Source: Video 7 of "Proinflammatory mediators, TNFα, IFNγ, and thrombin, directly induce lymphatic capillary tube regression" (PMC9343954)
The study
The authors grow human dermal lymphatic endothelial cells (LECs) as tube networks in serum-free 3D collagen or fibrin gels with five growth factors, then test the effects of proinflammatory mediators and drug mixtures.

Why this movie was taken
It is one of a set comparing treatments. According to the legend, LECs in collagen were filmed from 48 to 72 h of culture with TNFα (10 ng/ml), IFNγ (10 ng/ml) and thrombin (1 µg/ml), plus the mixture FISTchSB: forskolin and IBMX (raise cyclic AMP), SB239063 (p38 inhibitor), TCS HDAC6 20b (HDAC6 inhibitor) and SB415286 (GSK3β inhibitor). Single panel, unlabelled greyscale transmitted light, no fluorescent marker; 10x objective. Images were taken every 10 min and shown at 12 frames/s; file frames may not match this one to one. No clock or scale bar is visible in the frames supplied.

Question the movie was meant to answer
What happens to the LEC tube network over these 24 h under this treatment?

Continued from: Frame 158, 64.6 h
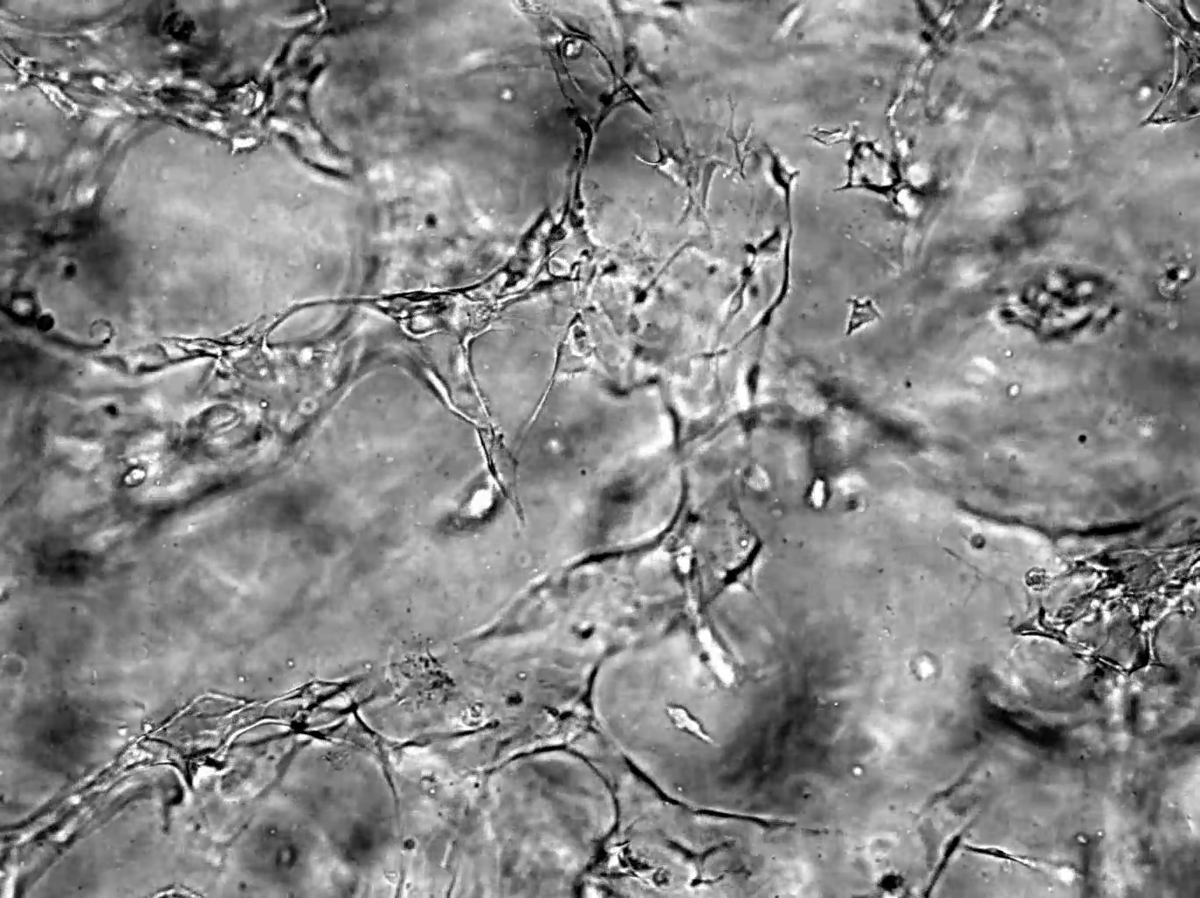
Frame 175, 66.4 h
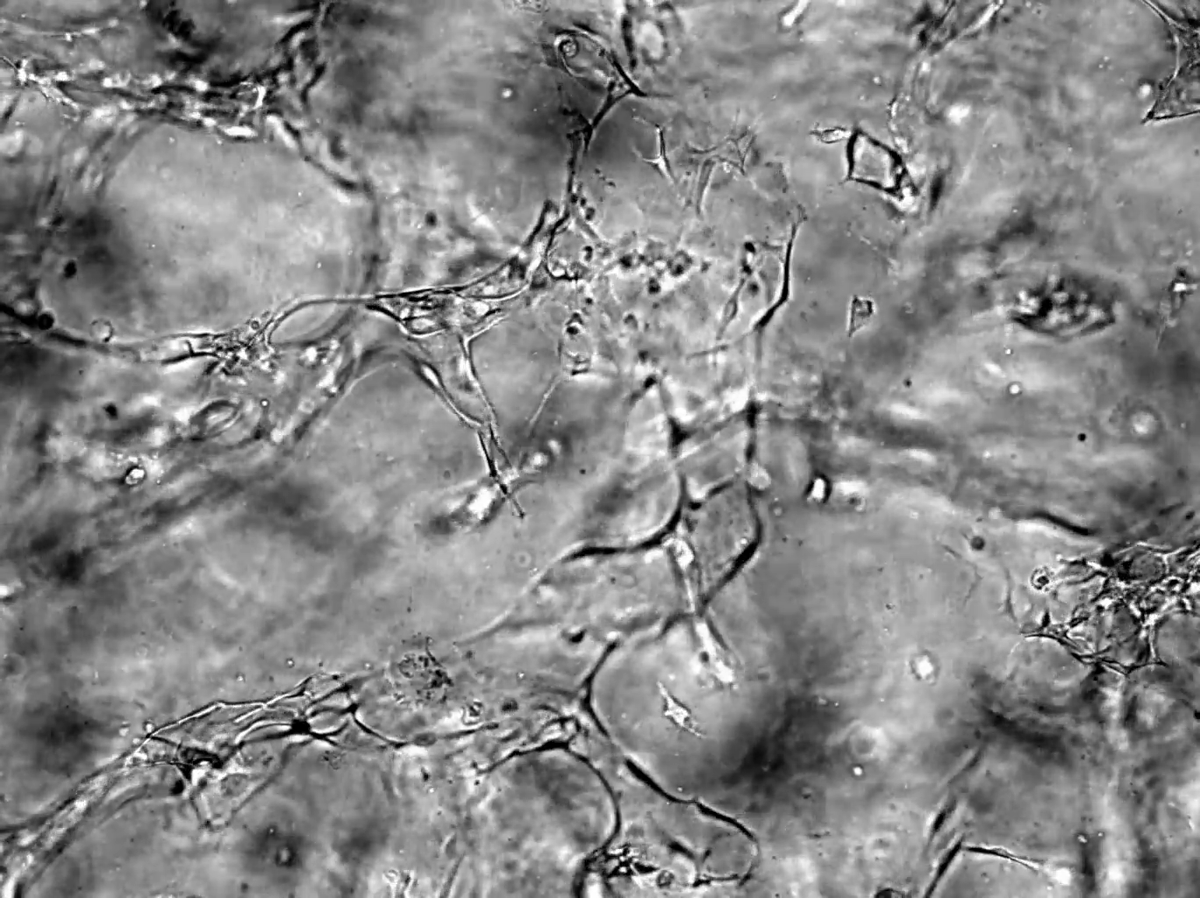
The cells have closed small meshes at the centre and lower edge while the thin upper contacts keep failing. The long cord beside the loop reconnects downward: a thickened strand below it elongates gradually and by 66.4 h meets the angular former crescent cell, which also sends an arm to the neighbouring branch, enclosing a polygonal gap. This probably reflects protrusion guided along neighbours, with new adhesions sharing the tension, although the cord's own link to that strand remains faint. At the lower edge, a strand's free tip curls back toward the knotted cluster and appears to complete a second small loop at the end.

The arm that had bridged the loop's apex comes away again by about 65.4 h, and the long cord's upper end thins, then withdraws late. Dark, rounded bodies line up across the upper sheet, consistent with continued blebbing or fragmentation. The strand above the right-hand web also loses its inner reach, so its earlier advance was brief or partly focus.

The ring-shaped cell regains its clear opening by about 65.2–65.4 h, so its crumpling was reversible; an opening alone does not prove a lumen.

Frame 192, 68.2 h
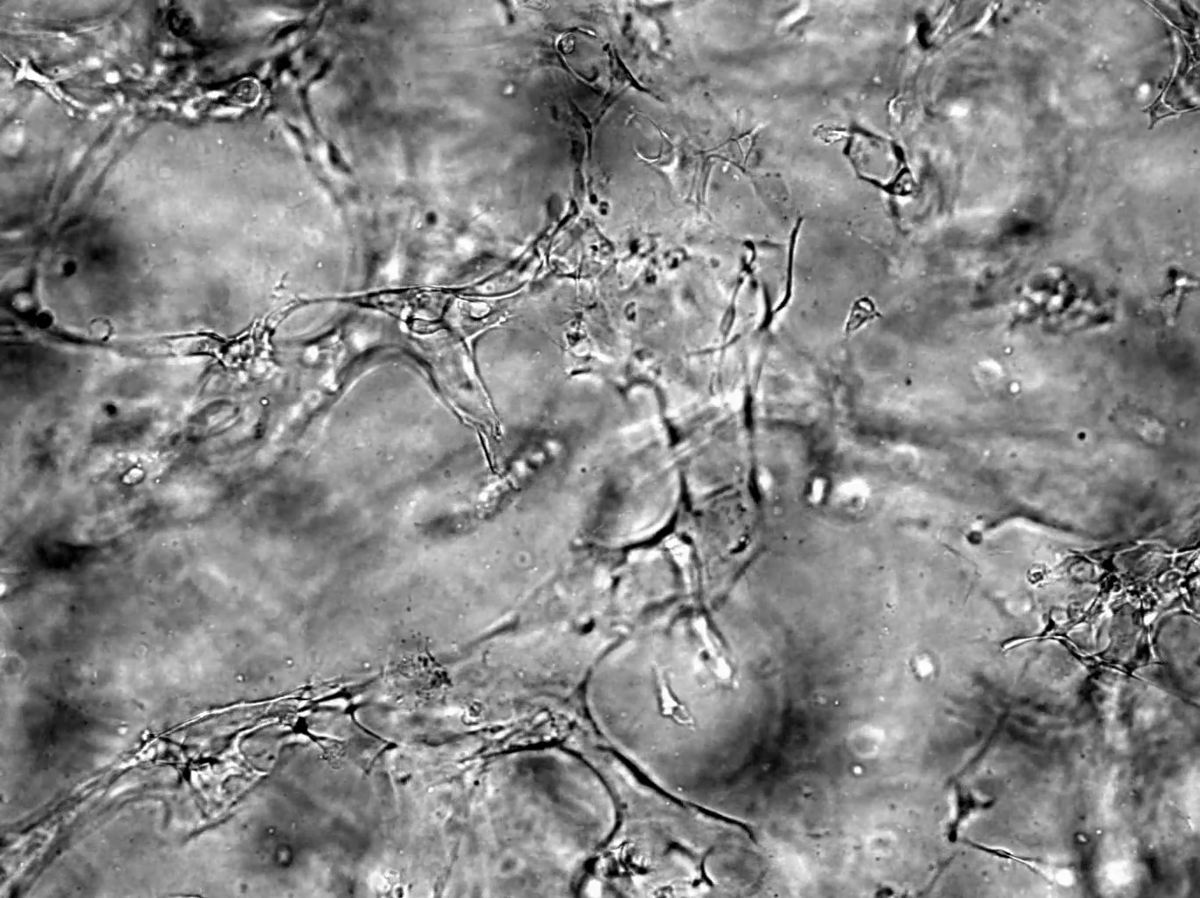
The small meshes closed at 66.4 h do not hold, so contacts are still turning over faster than they mature. The lower-edge strand releases its curled tip by about 67.0–67.2 h and ends mostly straight and free, opening the second loop. Around the central polygon, the right wall fades late, leaving a dark body beside it, though focus may contribute. The cell on its left draws in its long arm, and the central strand gains a hooked top, framing a wider arch. Near the lower-left web, the link toward the lower centre ends in a small foot by about 67.2 h, suggesting that a thin contact gave way under actomyosin pull.

The abrupt change is at the lower right. The cell that had drawn out into a long strand stays smooth until about 67.2 h, becomes beaded by about 67.7 h and has lost that shape by 68.2 h, a speed that fits sudden fragmentation or blebbing better than slow retraction.

The central sprout also shortens gradually. Protrusion continues: the strand above the right-hand web reaches inward again, the web puts out a pointed arm, and the long cord's upper end meets its neighbour in a fork, if they lie at the same depth. The far-right mass loses its smooth outline and becomes a granular clump, making death more likely but still unproven.

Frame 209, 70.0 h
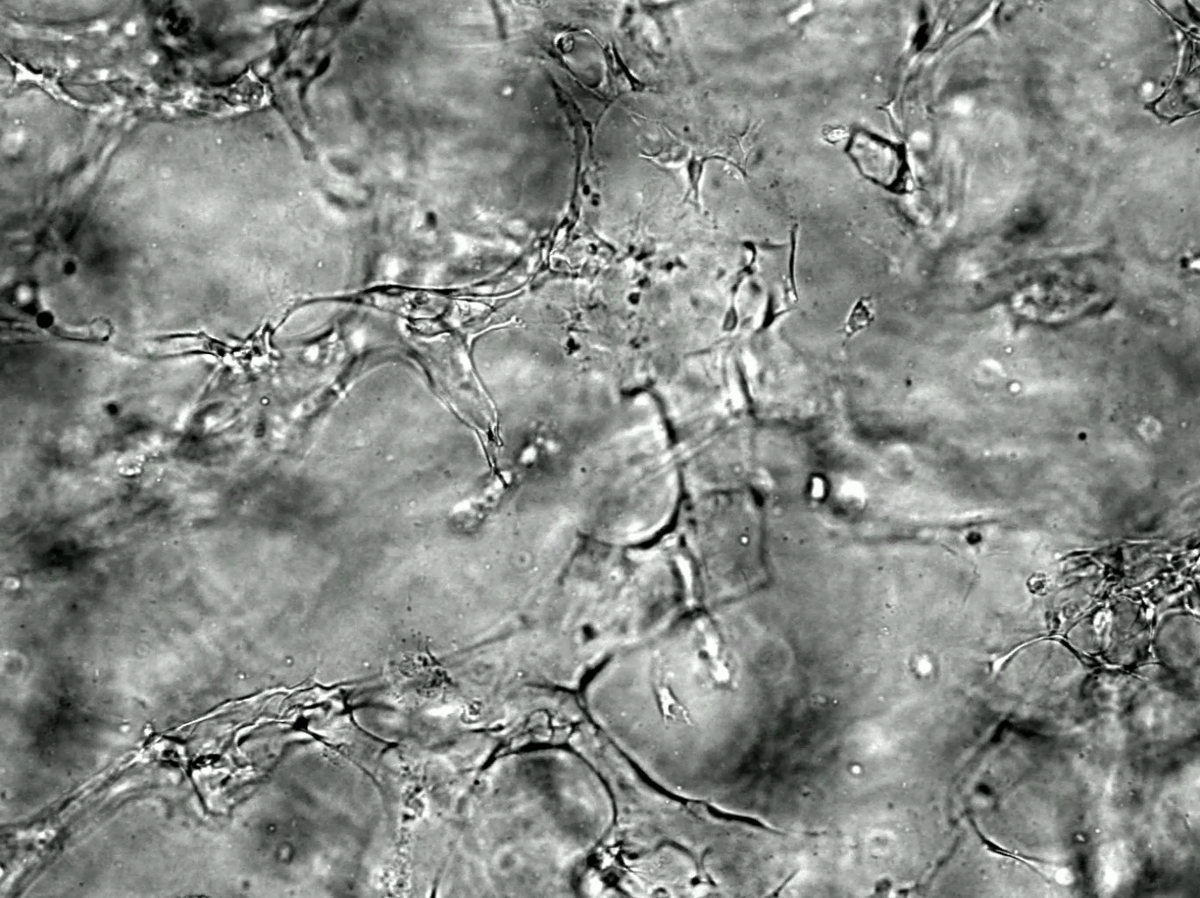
The cells tighten a few central and lower strands while shedding arms elsewhere, so the turnover goes on. The polygon's right wall, which I read as fading, is continuous by 68.5 h; it then straightens from a curve into an angular frame and lasts to 70.0 h. A curve pulled straight suggests tension between adhesive corners, and the earlier loss was probably focus. Below it, the free lower cord thickens and lengthens steadily, consistent with protrusion on firm matrix grip.

The hooked top of the central strand loses its leftward arm and ends blunt, and the far-left cord parts from the central network late, possibly partly by tilting out of focus. Beside the right-hand web, the strand loses its link to the web, then a process appears on its inner side, as if the cell had repolarised.

More dark bodies replace cell outlines below the upper sheet, consistent with fragmentation. The far-right mass, however, regains an elongated outline, which weakens my reading of death there.

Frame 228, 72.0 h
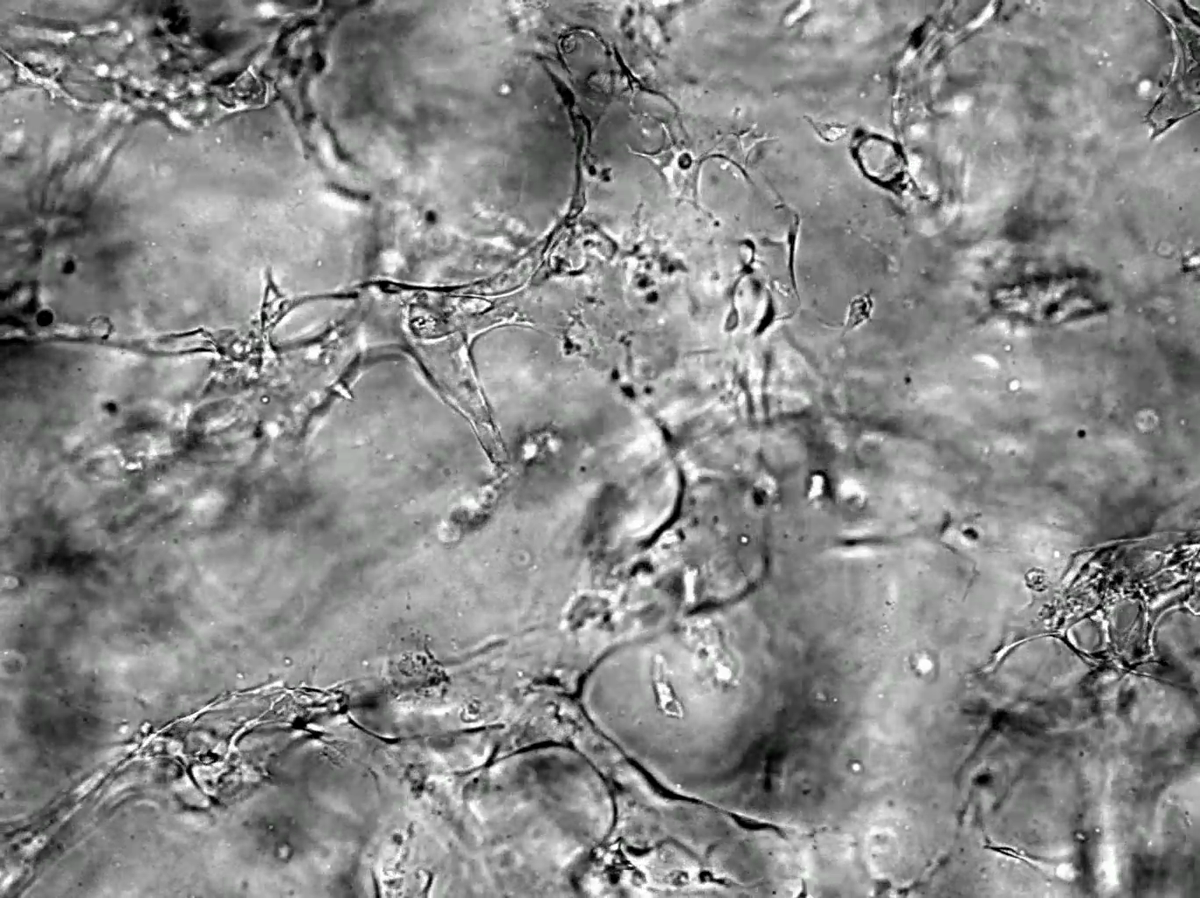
The cells end the movie still re-linking, but the network stays broken. Around the central polygon, the crossing strand on top fades by about 70.6–71.0 h, and the angular right wall relaxes into a curve. That supports my view that its corners carried tension, which eased once one anchor gave way. Below and to the left of the loop's base, outside the polygon, granular, lobed bodies appear from about 71.3 h, suggesting fragmentation and perhaps death, while the thick strand beside them keeps its outline. The far-right mass also turns dark and ragged, reviving that possibility there.

Elsewhere, the far-left cord meets the central network again by about 71.0 h, though focus may have exaggerated its gap. Late on, the star-shaped cell in the upper network extends a thin arc to the neighbouring strand, which reaches the spindle cell, so protrusion and probably adhesion still work.

Over 24 h, then, cords and motile cells survive in places, but most contacts turn over before maturing. The mixture did not preserve the original network; whether it limited the damage needs the parallel movies.

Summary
The lymphatic endothelial network survives only while junctions and matrix adhesions withstand actomyosin pull. At 48.0 h the cells form connected cords, spread sheets and blind branches. Edges draw in first, the long left cord parts by 49.0 h but is bridged again from about 51.3 h, and thin partitions and rims fail by 51.8 h. The central loop opens by 52.8 h, with its lower strands outlasting its apex. Some rounded cells spread again by 55.1 h, so that rounding was reversible, but several contract again by 56.6 h. From 57 to 68 h the cells repeatedly re-link: a small cell joins the lower-left cord and stays, the left cord splits at about 57.4 h and is spanned again by 62.5 h, while the loop apex, the central route and small meshes form and break. Dark, rounded bodies appear in the upper sheet from about 55 h and at the loop apex from about 58.5 h, an upper strand beads from 63.8 h and the lower-right cell at about 67.7 h, suggesting fragmentation or death. By 72.0 h, lower and left cords, a lower arch and active protrusions persist, but most original central connections are gone. Focus drift makes some thin links uncertain.

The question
The network fragments and rewires over these 24 h; it is neither preserved nor wholly destroyed. Comparing 48.0 and 72.0 h shows the loss of the central loop and much of the main cord. The 51.8 and 56.6 h frames show side contacts and then the loop failing, and 64.6 h shows local reconnection alongside dark bodies. The movie answers the descriptive question partly, because branches leave focus and lumens and death are unlabelled. A rough length of in-focus cell edges and cords ends at 84–89% of its start here, against 84–97% in the collagen control with FIST alone and 54–83% with FIST plus the same mediators. That fits partial protection, but each condition is one field, starting densities differ and the measure depends on focus, so it does not prove it; the treatment itself also rests on the legend. In blood endothelial monolayers, thrombin's barrier effect peaks within 10 min and fades in about an hour (PMC4254100). Thrombin could therefore explain early contraction if it was added near the start of filming, but the later cycles probably need the cytokines or ordinary motility as well.

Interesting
1. Some isolated cells change length repeatedly yet barely travel: one below the central network stays near its 48.0 h site until 72.0 h, whereas one at the lower left does move and joins a cord at about 57 h. Matrix confinement or poor polarity could explain the first, and GSK3β or HDAC6 inhibition might contribute. I am fairly sure of the behaviour, not the cause. Tracking cells with each inhibitor omitted would test it.

2. The ring-shaped cell keeps or regains a clear opening (51.8, 56.6, 72.0 h) despite crumpling at 64.6 h. It could be a large vacuole, a tube remnant or a bent cell. The opening is clear; its nature is unknown. Confocal imaging with membrane and podocalyxin labels, plus dextran, would distinguish these.

3. Dark bodies gather mainly at the loop apex and upper sheet, while nearby cords last. Loss of spreading may sensitise cells to cytokine-induced death, or death may cause the breaks. My confidence is moderate for the location and low for the mechanism. Live caspase, annexin V and VE-cadherin reporters would show the order, with ROCK or caspase inhibition testing cause.

